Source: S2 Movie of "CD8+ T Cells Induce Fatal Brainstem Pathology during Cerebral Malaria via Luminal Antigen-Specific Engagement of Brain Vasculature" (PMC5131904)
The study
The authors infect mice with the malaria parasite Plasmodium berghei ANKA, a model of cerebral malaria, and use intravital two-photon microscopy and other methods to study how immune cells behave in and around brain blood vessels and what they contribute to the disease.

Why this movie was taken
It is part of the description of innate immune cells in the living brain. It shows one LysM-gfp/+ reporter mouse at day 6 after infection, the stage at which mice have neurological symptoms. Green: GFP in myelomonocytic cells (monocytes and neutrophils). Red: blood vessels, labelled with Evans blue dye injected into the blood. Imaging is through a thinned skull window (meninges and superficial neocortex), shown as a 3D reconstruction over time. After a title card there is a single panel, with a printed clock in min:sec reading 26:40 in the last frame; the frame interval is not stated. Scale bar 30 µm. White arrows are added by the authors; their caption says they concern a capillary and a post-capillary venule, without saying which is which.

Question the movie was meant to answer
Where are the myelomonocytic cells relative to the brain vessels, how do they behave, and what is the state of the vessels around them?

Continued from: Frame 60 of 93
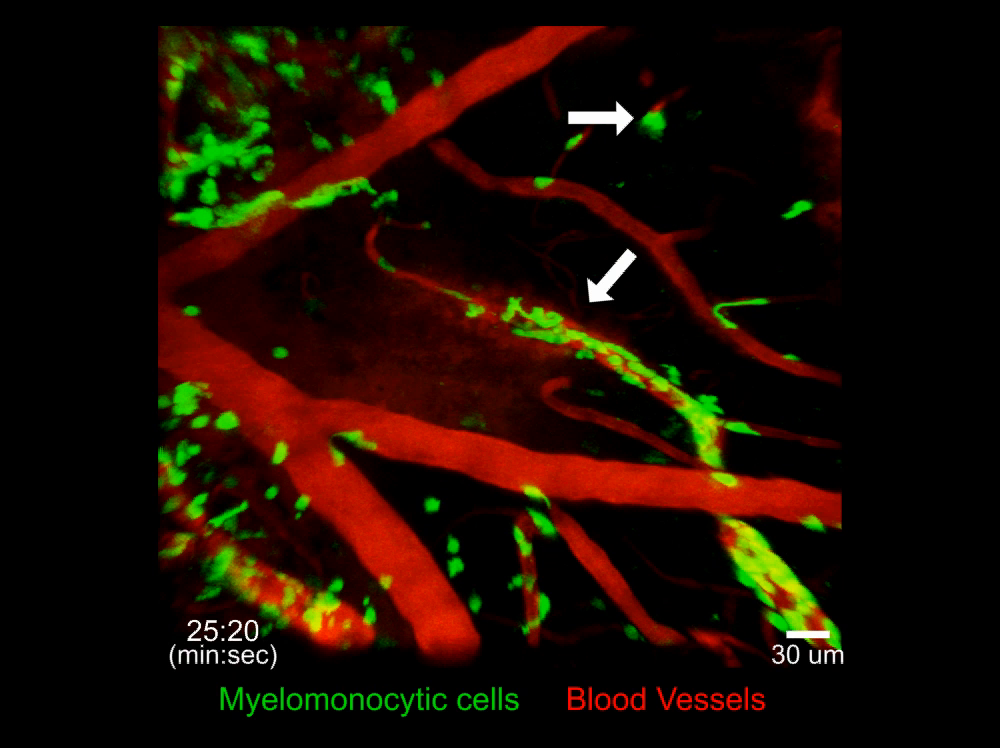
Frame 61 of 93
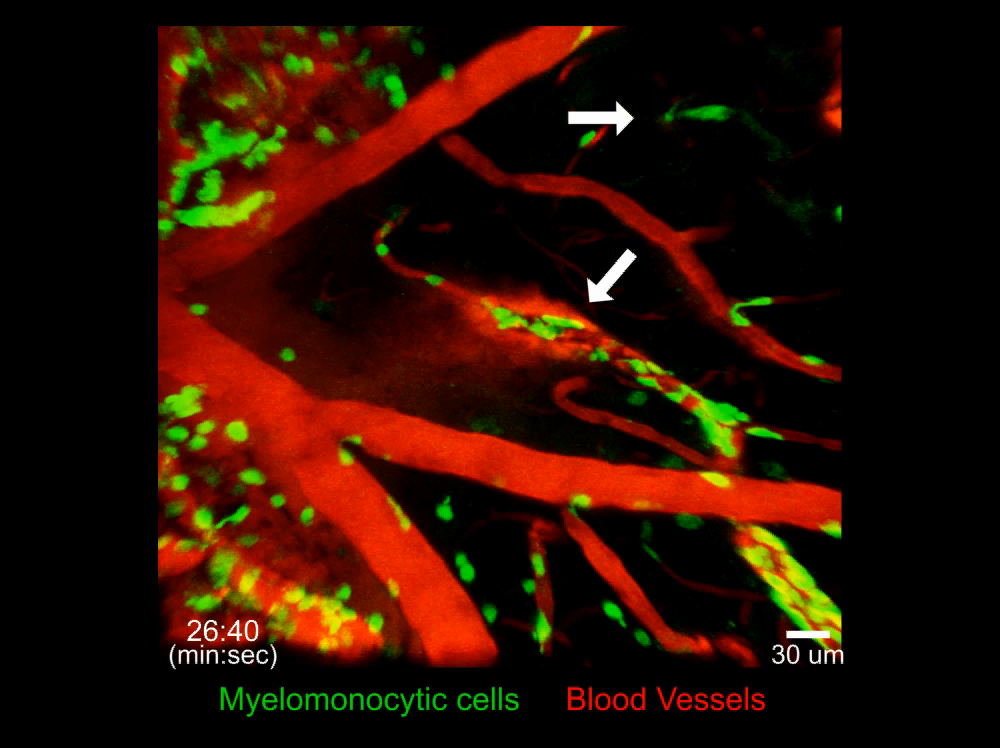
This image is stamped 26:40 but does not show the circulation's end state; it almost certainly belongs one time step before 00:00. Myelomonocytic cells match their 00:00 positions and shapes as closely as cells match between successive images and bear little relation to 25:20. The tissue also lines up with 00:00, without the roughly 7 µm drift built up by 25:20, and dye in the large vessels is back at its starting brightness. The sudden differences from 25:20 are therefore not a burst of leakage, detachment or new arrest.

Read as the earliest view, it helps to order events. Evans blue haze hugs the marked venule's upstream cell cluster, strongest within about 15 µm, while the tissue toward the large vessel is darker than it became at 01:20. That places the first leakage at the cell-rich stretch, before dye spread outward. The lead cell in the feeding capillary sits about 8 µm upstream of its 00:00 position, fitting a slow advance of about 6 µm/min.

At the marked capillary, an elongated cell lies in a vessel-like line with almost no dye, so cells were there before the flare seen at 05:20. This order would fit a plug giving way, but it does not show that the cells caused the leak. Large vessels keep crisp walls, and dye lies between the venule's cells, so its lumen is not sealed.

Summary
In this day-6 mouse, myelomonocytic cells accumulate selectively in a few vessels, as would be expected if activated venular endothelium holds them by adhesion. At 00:00 they crowd the marked vessel, probably a post-capillary venule, and a cell-packed venule about 30 µm wide, while the largest vessels are evenly filled with Evans blue and carry few cells. Haze, probably leaked albumin, surrounds the marked venule's upstream cluster. Between 00:00 and 01:20 it spreads toward the large vessel, more than doubling there; it fades to a low at about 13:20, rises again at 17:20 and declines after 22:40. The marked capillary, nearly dye-free at first, shows a brief dye flare peaking at 05:20 and mostly gone by 16:00. Cells creep through the feeding capillary at about 5–9 µm/min, some moving back upstream, and plasma filling there is interrupted at about 18:40–21:20, then returns as a thin thread by 22:40. The venule's clusters loosen and repack without sealing the lumen, while other cells crawl along vessels at up to about 17 µm/min. The image stamped 26:40 almost certainly precedes 00:00, so 25:20 is the true endpoint.

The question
The movie answers partly. Location is fairly clear: cells line or fill selected venules, sit singly in capillaries, and lie scattered outside dyed lumens (frames 30, 34). Behaviour is also fairly clear: many persist, others crawl, some reverse, and clusters rearrange (frames 34–60), though the projection cannot prove extravasation. Vessel state is suggestive. The marked venule probably leaks where cells cluster (frames 34, 57), and the marked capillary shows a transient focal flare after a cell-filled, nearly dye-free state (frames 31–49), fitting partial obstruction and a brief leak. Focus changes could contribute to both, but neighbouring vessels do not change in step. In the study's companion movie, an uninfected brain holds few GFP-positive cells and shows no comparable haze, whereas another day-6 mouse carries many on a very wide vessel, so sparing of the largest vessels is not general. Without cell depletion, one mouse cannot show whether the cells cause the damage.

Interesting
1. Leakage does not follow cell density. The most crowded venule keeps a crisp outline, while the marked venule has haze (frames 34, 57) and the marked capillary flares beside only a few cells. Earlier work saw leakage from post-capillary venules but not capillaries [PMC3486917]. Local endothelial injury, parasites or cell subset may matter more than number. Observation fairly sure, explanation unsure. Test: image labelled parasites, junction proteins and Ly6G/Ly6C, and compare leakage per vessel after depletion.

2. The haze is one-sided and comes in waves, extending toward the large-vessel fork while tissue farther out on the venule's other side stays dark (frame 34). At 01:20 and after 17:20 it is strongest away from the cell cluster, which plain diffusion from the venule would not give. Plasma may be carried along a meningeal or perivascular compartment, or have a second source. Pattern moderately sure, since depth could mimic it. Test: z-resolved imaging with dextrans of several sizes and labelled astrocytes.

3. Single cells may intermittently stall capillary flow (dye gap at 18:40–21:20, partial refill by 22:40), and cells move upstream between 05:20 and 13:20. Either the cells crawl against the flow or the flow itself reverses. Brief, repeated stalls could reduce oxygen delivery without permanent plugs. Sure of the reversal, moderately sure of the gap, unsure about flow, because dye shows plasma filling rather than speed. Test: fast line scans of red cells, oxygen imaging, and integrin or ICAM-1 blockade.

